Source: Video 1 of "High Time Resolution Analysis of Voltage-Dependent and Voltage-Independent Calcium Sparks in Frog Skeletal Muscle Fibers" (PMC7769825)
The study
The authors isolate intact single fibers from toe muscles (flexor digitorum brevis) of the frog Rana pipiens and use high-speed confocal microscopy to record calcium sparks, which are brief local calcium releases from the sarcoplasmic reticulum. Fibers are bathed in normal Ringer, in raised-potassium solutions that depolarize them slightly, or in 1 mM caffeine.

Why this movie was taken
The text cites it as a check for movement artifacts; no local perfusion was used during recording. A single fiber is loaded with the calcium dye Fluo-4 AM (green, brighter when calcium rises). It is a single-panel x-y time series of 60 frames. The image of 512 x 512 pixels corresponds to about 106 x 106 µm. Recordings in the study were made at 30 or 60 frames per second; the rate for this file is not stated. No clock or scale bar is visible in the frames supplied. The available caption does not give the bathing solution, so the treatment is unsure.

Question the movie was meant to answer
Do the structural elements of the fiber keep their position during the recording, and how does the local fluorescence behave over time?

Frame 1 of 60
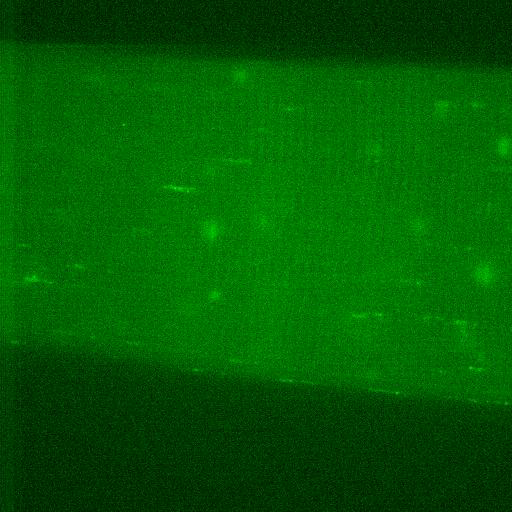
This fiber is one intact muscle cell, and its Fluo-4 signal suggests it is at rest, with low calcium throughout the cytosol and possibly a few sites of local release. Along its length, myofibrils are wrapped by the sarcoplasmic reticulum (SR), the calcium store, and T-tubules carry surface depolarization inward. In frog muscle, voltage sensors in the T-tubules open ryanodine receptors in the SR, and calcium released by one group can recruit neighbouring channels. A brief opening of such a cluster makes a spark, which ends as the channels close and calcium diffuses away, binds buffers and is pumped back. Slight depolarization triggers sparks through the voltage sensors, whereas caffeine sensitizes the receptors directly; which, if either, applies here is unknown.

Fluo-4 fills the roughly 65 µm wide fiber fairly evenly, with faint cross-banding that probably follows the sarcomeres, so there is no sign of a global release. Several soft, rounded patches a few micrometres across are candidate sparks. The thin streaks along the fiber axis and lower margin more likely mark dye held in organelles between myofibrils or near the surface membrane. One frame cannot separate these: sparks should vanish within a few frames, while fixed structures should persist and show whether the fiber moves.

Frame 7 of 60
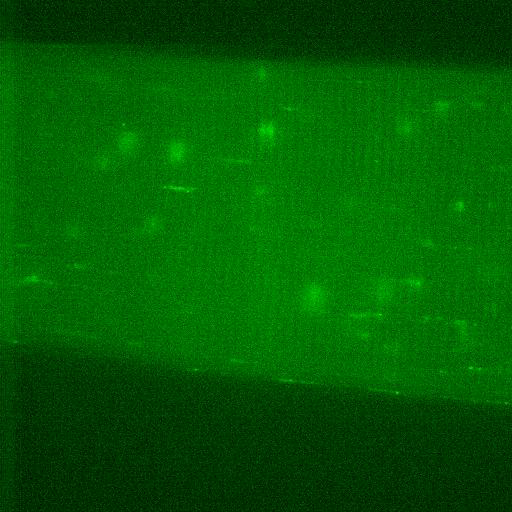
Clusters of ryanodine receptors are opening briefly at scattered sites, and each release ends before it can spread into a wave. Most of the rounded Fluo-4 patches in frame 1 are gone one frame later, and new ones a few micrometres wide keep appearing elsewhere, including several in frame 7. This turnover fits calcium sparks: release channels probably close within milliseconds, and diffusion and buffers then disperse the calcium, with slower reuptake by SR pumps. Activity varies between frames, so the larger number in frame 7 does not establish a trend. Such frequent release would be unusual for an undisturbed intact frog fiber, so mild depolarization or caffeine is likely, but the movie cannot tell them apart.

The axial streaks and the fiber's edges hold position, and overall Fluo-4 brightness stays steady, so the sparks are not driving visible contraction. One soft patch near the upper edge, toward the right, is present in every frame so far, so it is probably a fixed dye-filled structure rather than a single spark.

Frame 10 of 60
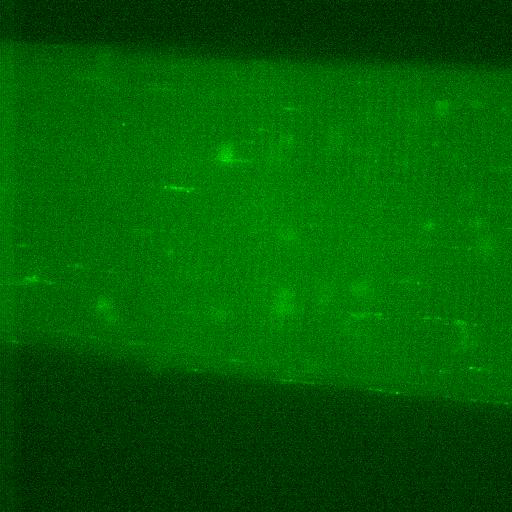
The release sites keep firing and shutting off independently, so the fiber produces a steady scatter of brief sparks rather than a building response. The bright, rounded Fluo-4 patches of frame 7 are largely gone by frame 8. The sets in frames 8 and 9 are replaced just as fast, leaving in frame 10 one bright spark beside an axial streak and several dimmer ones. At 30 or 60 frames per second, the calcium at each site therefore falls within about one frame, some 17–33 ms.

Below the fiber's midline, compact patches appear in frames 7, 8 and 9 within 2–3 µm of each other, about one sarcomere. The frame 8 patch is smaller and sharper than the one before it, so it is probably fresh release from a neighbouring cluster rather than leftover calcium. Local recruitment could explain this, but so could chance at this spark density.

The streaks, the fiber's edges and the persistent upper patch stay in place, so sparks come and go without visible shortening.

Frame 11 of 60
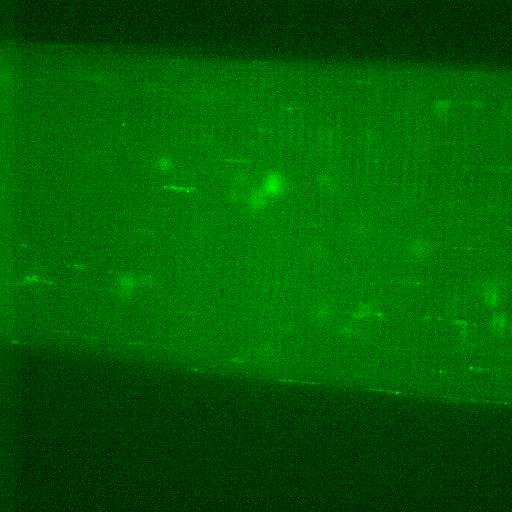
Release channels in several neighbouring clusters have probably opened almost together: in the upper middle of the fiber, one bright Fluo-4 patch about 4 µm wide now adjoins a dimmer one some 4–5 µm away, with a fainter, diffuse patch beyond. None was evident at these sites one frame earlier. The pair is offset both along and across the fiber, so calcium from one cluster could have recruited the other. Independent openings remain possible, and one frame cannot show which came first. The dimmer patches may be weaker, further decayed or partly out of focus.

The bright frame 10 spark beside an axial streak has vanished while the streak remains, which separates brief release from fixed dye. The paired patches below the midline have also gone, and new sparks appear toward both ends of the fiber. Background Fluo-4, streaks and fiber edges hold steady, so even clustered release remains local and causes no visible shortening.

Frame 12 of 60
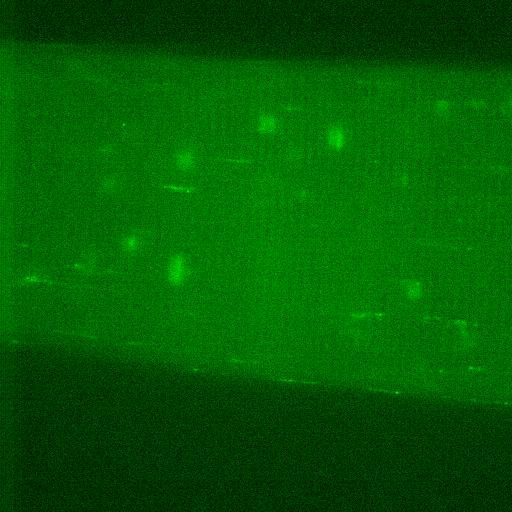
Even near-simultaneous opening of neighbouring clusters did not start a wave: the Fluo-4 patches grouped in the upper middle of the fiber in frame 11 have all gone, leaving no bright residue. Release there probably ended on its own, with diffusion and buffering clearing the calcium. The nearest bright new sparks lie more than 10 µm away, too far for calcium from that group to have plausibly triggered them within one frame, so they are probably independent openings.

Below the midline, one new spark is stretched across the fiber, about 6 µm by 3–4 µm, and another in the upper half is mildly elongated the same way. In frog muscle, T-tubules and release channels line up across the fiber at the Z-lines, so several clusters along one Z-line may have opened together. Uneven diffusion or the scan could also contribute.

The axial streaks, persistent upper patch and fiber edges hold position, so there is still no visible shortening.

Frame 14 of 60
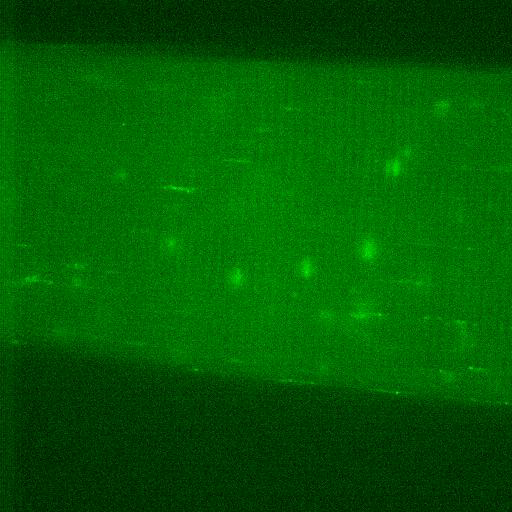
Release clusters keep opening and closing without synchrony, so calcium stays local. The bright sparks of frame 12 were gone by frame 13, including the one stretched across the fiber. Most of frame 13's sparks had vanished in turn by frame 14. Three bright sparks now lie below or near the midline, about 13–15 µm apart. None shows a trail linking it to the others, so these are probably independent openings rather than a travelling wave. Two are again mildly elongated across the fiber, which supports release from several clusters along one Z-line. In the upper half, a bright spark has a dimmer partner about 4 µm away, where local recruitment is possible but unproven.

One site behaves differently: a soft glow beside an axial streak below the midline appeared in frame 13 and is still there, more diffuse. Prolonged or repeated release, or calcium spreading from out of focus, could explain it, so the earlier one-frame decay does not hold for every site. Streaks and fiber edges stay put, showing no visible contraction.

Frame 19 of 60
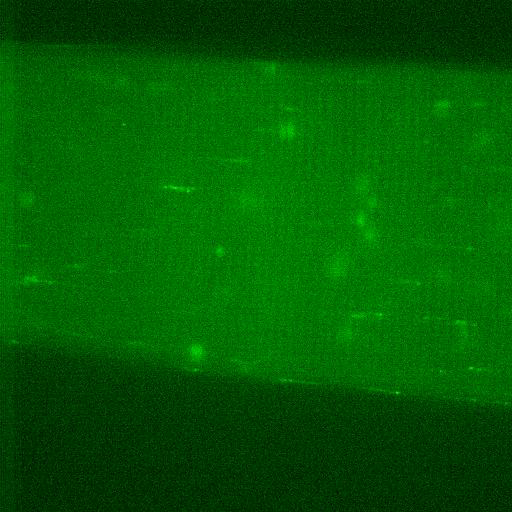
Release clusters have probably fired almost together along a transverse line: four Fluo-4 patches in frame 19 form a zigzag about 10 µm long, spaced roughly 4 µm apart. None was there one frame earlier. Their sideways offset is about 2 µm, close to one sarcomere, so the active clusters may alternate between neighbouring Z-lines. Recruitment by calcium from an adjacent cluster fits this pattern well, but a shared trigger or chance also could, and the firing order is not resolved.

Some patches in frame 15 lay only 2–4 µm from frame 14 sparks rather than on top of them, which favours fresh neighbouring release over leftover calcium. That activity then died out instead of growing, and this part of the fiber was fairly quiet through frames 16–18. The glow beside the axial streak cleared by frame 15, so it was brief. The streaks and fiber edges again show no visible shortening.

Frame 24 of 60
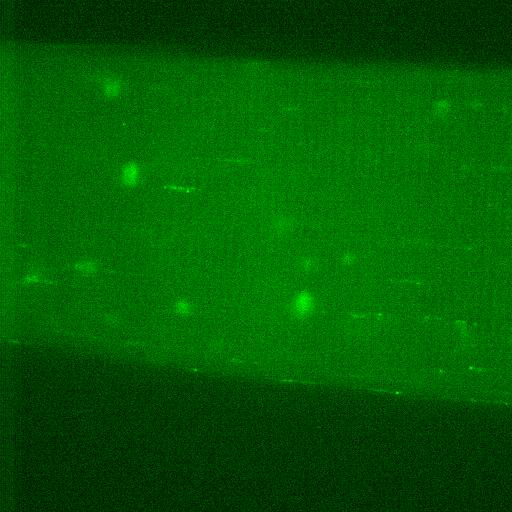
Calcium from one release group might nudge nearby groups to fire, but most steps here are too wide to show it, and each small cluster of activity soon dies out. The zigzag of frame 19 was gone one frame later. A separate frame 19 spark in the upper half was followed in frame 20 by two sparks side by side along the fiber axis and a third on its other side, roughly 5–9 µm away, and all had vanished by frame 21. Calcium would have had to carry that far within a frame, so independent openings are at least as likely. Between frames 22 and 23, a spark toward the right end was replaced by one about 2 µm along the axis, near one sarcomere, then by nothing. Recruitment across a Z-line is more plausible at this distance, though chance or leftover calcium is possible.

Next to one axial streak below the midline, sparks appeared in frames 20 and 22 about 2 µm apart, with a quiet frame between, so this small region can release again quickly, perhaps from different clusters.

The two brightest frame 24 sparks are again elongated across the fiber, but lie far apart and are probably independent. The streaks and fiber edges still show no shortening.

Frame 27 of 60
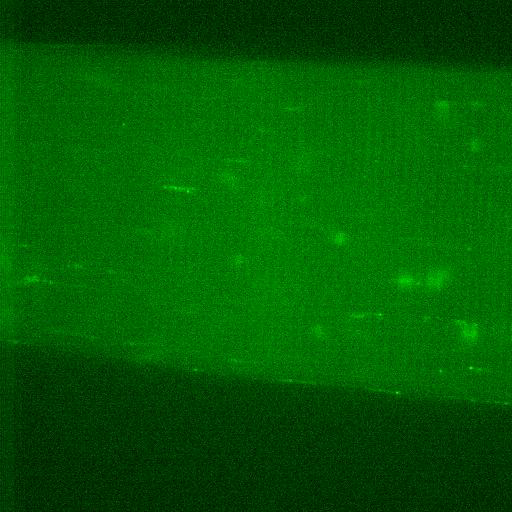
One of the largest sparks was followed by a dim release signal close by, but it is unclear whether this is old calcium or a new opening. The brightest frame 24 spark, below the midline, was replaced in frame 25 by a broader, much dimmer Fluo-4 patch centred about 2 µm further along the axis, roughly one sarcomere, and this was gone by frame 26. A cloud spreading after the channels closed should stay centred on its source, so weak release from the next Z-line is as likely as calcium that outlasted the release. The other bright, elongated spark left no trace after one frame, as most sparks so far have done.

Release was weak in frame 25, then a loose group fired in the upper half in frame 26. In frame 27 two patches 6–7 µm apart flank the end of an axial streak, neither evident a frame earlier, so recruitment and independent opening both remain possible. Another spark flares against a fixed structure nearby. Streaks and fiber edges stay put, so these shifting sites reflect new release, not movement.

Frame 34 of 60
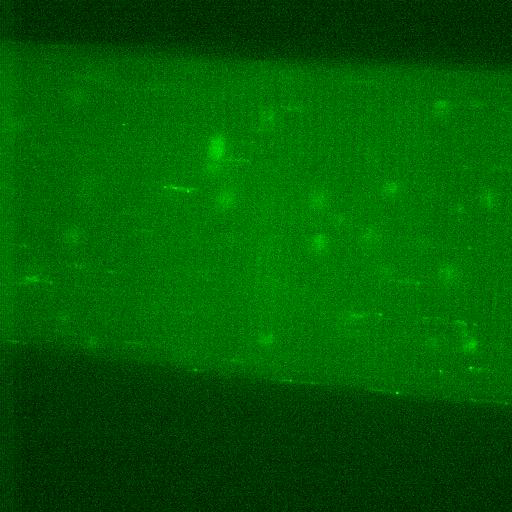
Neighbouring release clusters have fired in short rows across the fiber, and each row has died out without growing into a wave. In frame 30, three Fluo-4 sparks formed an oblique line across mid-fiber, 10–13 µm apart, too widely spaced for one to have readily triggered the next. In frame 31, three patches lined up over about 11 µm, spaced about 4–7 µm apart; one frame later they were gone and that region was quiet. In frame 33, two touching patches formed an oblique release, one of them within about 1 µm of the brightest frame 30 spark. Two silent frames lie between, so that site or its immediate neighbour has opened again.

In frame 34 another row of about 11 µm has lit up near an axial streak in the upper half. A compact frame 33 spark lay between two of its sites, 4–5 µm from each, so its calcium may have recruited clusters on either side; independent opening remains possible. Clusters sharing a Z-line may open together, which the transverse alignment suggests but does not prove.

Release is widespread in frame 34, but frame 32 was sparse, so this is fluctuation rather than a trend. Streaks and fiber edges hold position, so there is still no visible shortening.

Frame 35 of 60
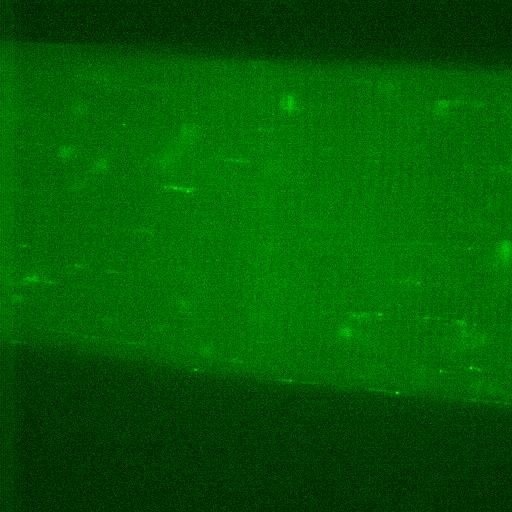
The release channels that fired together in frame 34 have shut, and this burst too has failed to become a wave. The transverse row by the axial streak is gone, as is the scattered group near mid-fiber, leaving that middle region quiet with no bright residue. The only signal near the old row is a dim, oblique Fluo-4 band about 7 µm long, starting roughly 6 µm from its brightest site. Its softness suggests release that is already decaying or lies out of focus; recruitment by the row is possible but unproven.

New clusters have opened elsewhere. One spark near the upper edge contains a sharp strip about 4 µm long across the fiber beside a dimmer rounded half, which fits release along a Z-line. It lies about 5 µm from a dim frame 34 patch, so recruitment is possible. Near the lower right, a compact spark has gone and a faint glow lies 2–3 µm away, either dispersing calcium or weak release beside it. Fixed streaks and fiber edges hold position, showing no visible shortening.

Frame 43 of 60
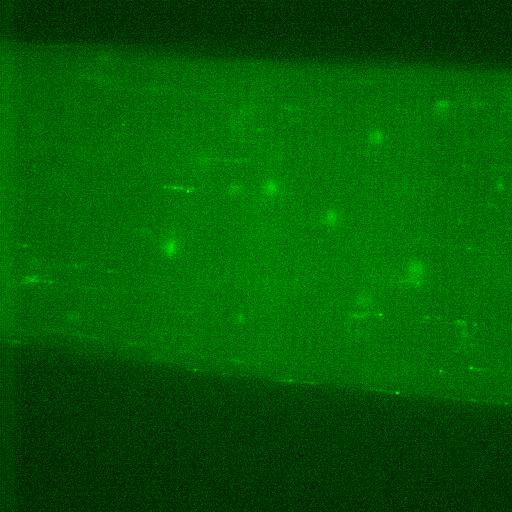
Calcium release came and went at separate sites, including one apparent series of steps across the fiber that may be coincidence. The largest event was in frame 36, below the midline: two adjoining Fluo-4 patches formed an oblique release about 10 µm long, mostly across the fiber, which had ended by frame 37. Its brighter part lies within 1 µm of a bright frame 4 spark, so a favoured release site may sit there.

A bright spark just below the midline in frame 38 was replaced in frame 39 by another about 7 µm away across the fiber, with a dimmer patch beyond it. In frame 40 a soft patch lay about 5 µm further in the same direction, and by frame 41 it had gone. Recruitment of clusters near one Z-line could give this order, but the gaps are wide, and the brighter frame 40 spark nearby lay to the other side, so a chance sequence is as likely.

In frame 43 a new spark opened about 2 µm from that last patch, after the area was quiet in frames 41 and 42. Its dimmer partner lies 7–8 µm away along the axis. Another spark glows against a fixed axial streak nearby. The bright frame 42 sparks have vanished. Streaks, fiber edges and background Fluo-4 hold steady, so release still causes no visible shortening.

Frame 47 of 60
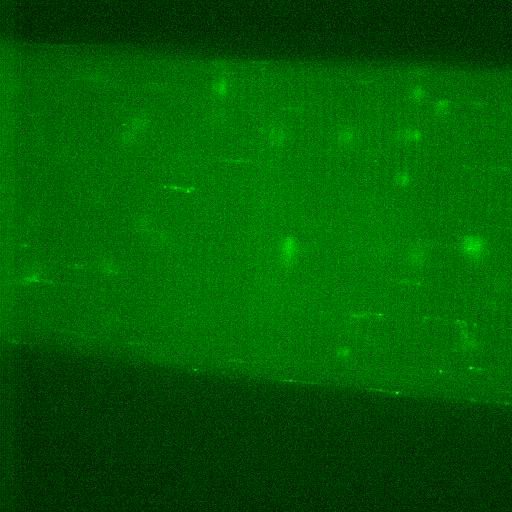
Release channels toward the right end have opened one after another at neighbouring sites, which could be recruitment but does not need to be. A Fluo-4 spark near the midline in frame 45 was replaced in frame 46 by two dimmer patches, 4–5 µm away on opposite sides across the fiber. In frame 47 a bright, large spark opened 4–5 µm beyond the lower of these, while the other side had gone quiet. Spread along or near a Z-line fits this order. However, the lower patch lies where faint release also appeared in frames 17 and 26, so that site may open on its own, and such distances are common by chance at this spark density.

The elongated mid-fiber spark in frame 47 lies about 1 µm from a soft patch seen in frame 44, with no clear release there in between. Channels at or beside that site can therefore release again within three frames, roughly 50–100 ms.

The frame 43 sparks cleared by frame 44, and release fluctuated before this stronger burst. Streaks and fiber edges stay fixed, so no shortening is visible.

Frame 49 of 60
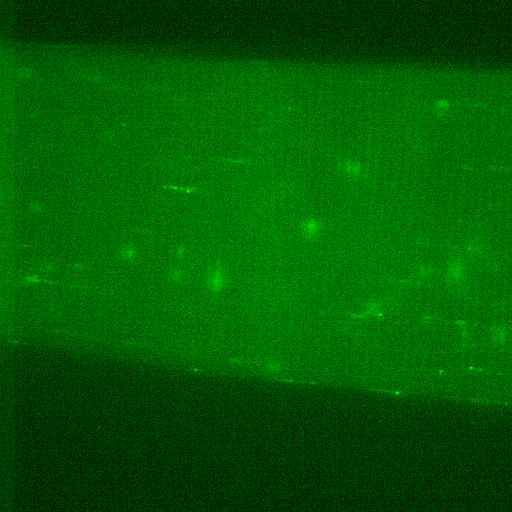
Release has moved to other nearby clusters, and no wave has formed at the right end, where activity still appears in each frame. The large frame 47 spark was followed in frame 48 by a soft Fluo-4 patch about 5 µm further across the fiber. In frame 49 a transversely elongated spark opened about 5 µm from that patch, this time along the axis, while a faint glow reappeared within about 1 µm of the frame 47 site. Calcium spreading between Z-lines could recruit clusters this way, and the glow hints at repeat release within about 33–67 ms. The change of direction at each step fits unrelated openings equally well.

Near mid-fiber, two small frame 48 sparks about 4 µm apart had ended by frame 49, when a larger elongated spark opened about 6 µm away across the fiber. Overall, release was weaker in frame 48, and by frame 49 most of the upper half was quiet. The persistent upper patch, streaks and fiber edges stay fixed, showing no shortening.

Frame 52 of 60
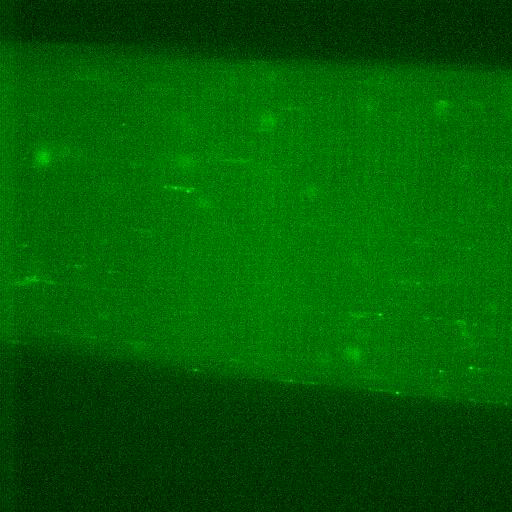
The release channels have become less active for a few frames, and a strong single opening during this lull recruited nothing visible. The sequence toward the right end ended by frame 50. In frame 51 a bright, isolated Fluo-4 spark, slightly elongated across the fiber, opened near mid-fiber, more than 10 µm from the nearest clear frame 50 spark. It was probably spontaneous rather than triggered by a neighbour. By frame 52 it had gone without the fading cloud left by one frame 24 spark, and the clusters around it stayed quiet. Release size alone therefore does not decide whether activity spreads; how ready the neighbours are to open, or chance, probably matters too.

Before that, the elongated mid-fiber spark of frame 49 was followed in frame 50 by a smaller one 7–8 µm away across the fiber, where recruitment is possible but the gap is wide. Frame 52's scattered sparks are mostly dim. Axial streaks, the persistent upper patch and fiber edges remain fixed, showing no shortening.

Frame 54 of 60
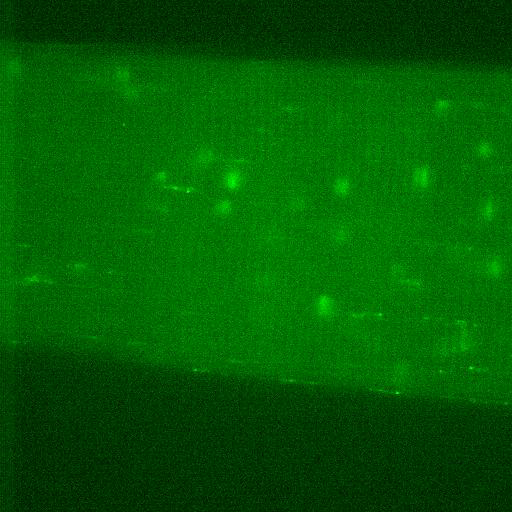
The lull has ended: many release clusters have opened in the same frame, spread so widely that each needs no single neighbour to start it. Activity picked up modestly in frame 53, and by frame 54 about a dozen Fluo-4 sparks are present. Three toward the right end line up roughly across the fiber but sit about 12 µm apart, too far for calcium from one to plausibly reach the next in a frame. Chance clustering, or a small shared rise in channel readiness, fits better. One of the brightest, below the midline, lies within about 1.5 µm of bright sparks in frames 4 and 36, so this spot probably holds clusters that open more readily than most.

Beside the bright axial streak, recruitment remains possible. A dim frame 52 patch was replaced by another about 3.5 µm away, then by a compact spark about 2.5 µm further, each step covering 2–3 µm along the axis, little more than a sarcomere; chance is not excluded. Near the lower right, the bright frame 53 spark left a dim glow within about 3 µm, either dispersing calcium or fresh release.

Background Fluo-4, streaks and fiber edges hold steady, so even this burst causes no visible shortening.

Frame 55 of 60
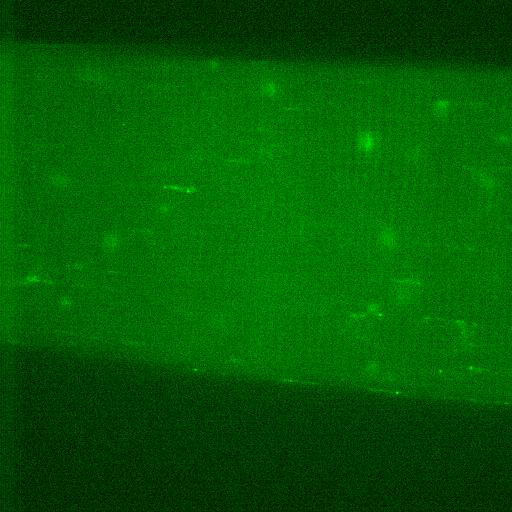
The widespread burst of frame 54 was also self-limited: its brightest release clusters have shut within one frame, leaving the middle of the fiber quiet with no clear residue. About a dozen other sites now show mostly weaker Fluo-4 sparks. The brightest opened in the upper half, more than 10 µm from any strong frame 54 spark, so it was probably independent. A crowd of simultaneous releases therefore did not push the fiber into a wave, presumably because channels close and buffers capture calcium before enough reaches the next clusters.

Toward the right end, the three sparks lined up across the fiber have gone, and a soft patch lies between the upper two sites, about 6 µm from each. Calcium from both sides could have recruited it, but weak, decaying or out-of-focus release would look similar. Below the axial streak in the upper half, a faint patch has become clearer at the same place, which suggests continuing or repeated release.

The streaks, persistent upper patch and fiber edges stay fixed, showing no shortening after the burst.

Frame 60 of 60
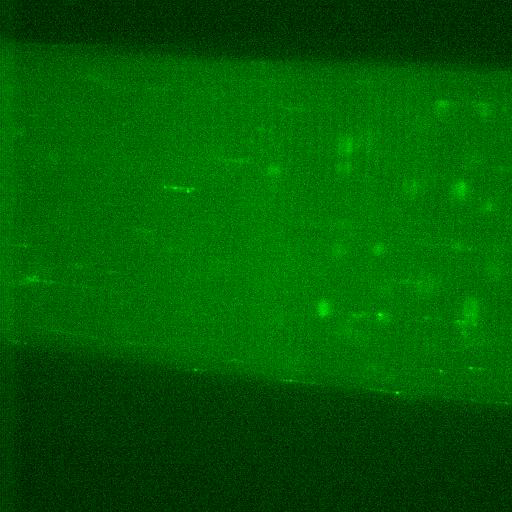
Release channels across one half of the fiber, toward the right end, have opened in a burst straight after a near-silent frame. Activity had thinned by frame 59 to one clear spark and a few faint patches. In frame 60 more than a dozen Fluo-4 patches share that half, while the other stays quiet. With so little visible release beforehand, stepwise recruitment across the whole group is unlikely. That half has hosted about two-thirds of the sparks all along, so chance is enough to explain the burst, although a brief shared rise in channel readiness is not excluded. Local recruitment within one frame remains possible for the pair 4–5 µm apart across the fiber.

Two sites released in frame 58, looked quiet or nearly so in 59, and fired again within about 2 and 4 µm in 60; the second spark is elongated across the fiber. The first is the spot below the midline that was also bright in frames 4, 36 and 54, so favoured clusters are probably being reused.

Streaks, persistent patch and edges hold position to the end, and background Fluo-4 stays steady. The flicker is therefore local release, not movement, with no sustained wave or visible shortening.

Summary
Clusters of ryanodine receptors in the sarcoplasmic reticulum open briefly and mostly independently in this muscle fiber, and each calcium release shuts off before it becomes a wave. The 60 frames last about 1–2 s if the rate was 60 or 30 frames per second. Fluo-4 shows about six clear sparks per frame (2 to 14), plus fainter ones, each roughly 3 µm wide at half its peak. On average less than 5% of a bright spark's signal remains at its site one frame later (about 17–33 ms), which fits sparks of about 11 ms in mildly depolarized and 17 ms in caffeine-treated frog fibers (PMC13297114). A few places stay lit for two frames (13–14, and nearby in 24–25), by slow decay or fresh neighbouring release. Some sparks line up across the fiber within one frame (19, 31 and 34). Apparent steps from one frame to the next (38–40, 45–49) are no more common than unrelated openings would give. Activity dips around frames 50–52, rises in 54, nearly stops in 59 and returns in one half of the fiber in 60, all within chance variation. Background calcium stays low and steady. Mild depolarization or caffeine probably drives this, but the movie cannot say which.

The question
The movie answers both parts clearly at the resolution available. The fiber's structures keep their position: both edges drift less than 0.1 µm between the first and last ten frames, and the axial streaks stay in register to about 0.2 µm in most frames where no spark overlies them, far below the 2.0 µm sarcomere spacing. The streaks also stay sharp, which argues against a large focus shift. Resting fluorescence falls by only about 1–2%. Local fluorescence rises and falls at changing sites against this fixed frame, as in frames 10–12 and 54–55, so the flashes are calcium release and not movement. The answer is only partial for spark kinetics, because most sparks last about one frame, and very small or out-of-plane movements cannot be excluded.

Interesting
First, sparks are slightly longer across the fiber than along it: about 3.0 against 2.8 µm, and about 16% longer in the brightest. Same-frame pairs lined up across the fiber are about 1.5–2 times as common as chance predicts, while pairs along the axis are not. Several clusters along one Z-line may open together. I am confident of the elongation and moderately confident of the alignment; a T-tubule or Z-line co-stain with faster imaging would test this.

Second, recruitment from one frame to the next is not detectable. Sparks 3–7 µm from a spark in the previous frame are as frequent as chance predicts, and a follower for one spark in ten would have stood out. Spark number also varies no more than for random, independent openings, so the frame 54 and 60 bursts need no shared trigger. Spread within a few milliseconds could still be hidden inside a frame. Imaging a narrow strip at a higher rate would test this.

Third, a few sites seem favoured. One below the midline flashes brightly in frames 4, 36, 54 and 60, and repeats within about 1 µm are somewhat commoner than expected from the local spark density. These sites may hold larger or more sensitive clusters; confidence is moderate because the numbers are small. Fast repeats after two or three frames (44–47 and 58–60) are no commoner than chance, so they do not measure channel recovery. Longer recordings and line scans through one such site, with a store calcium indicator, would help.

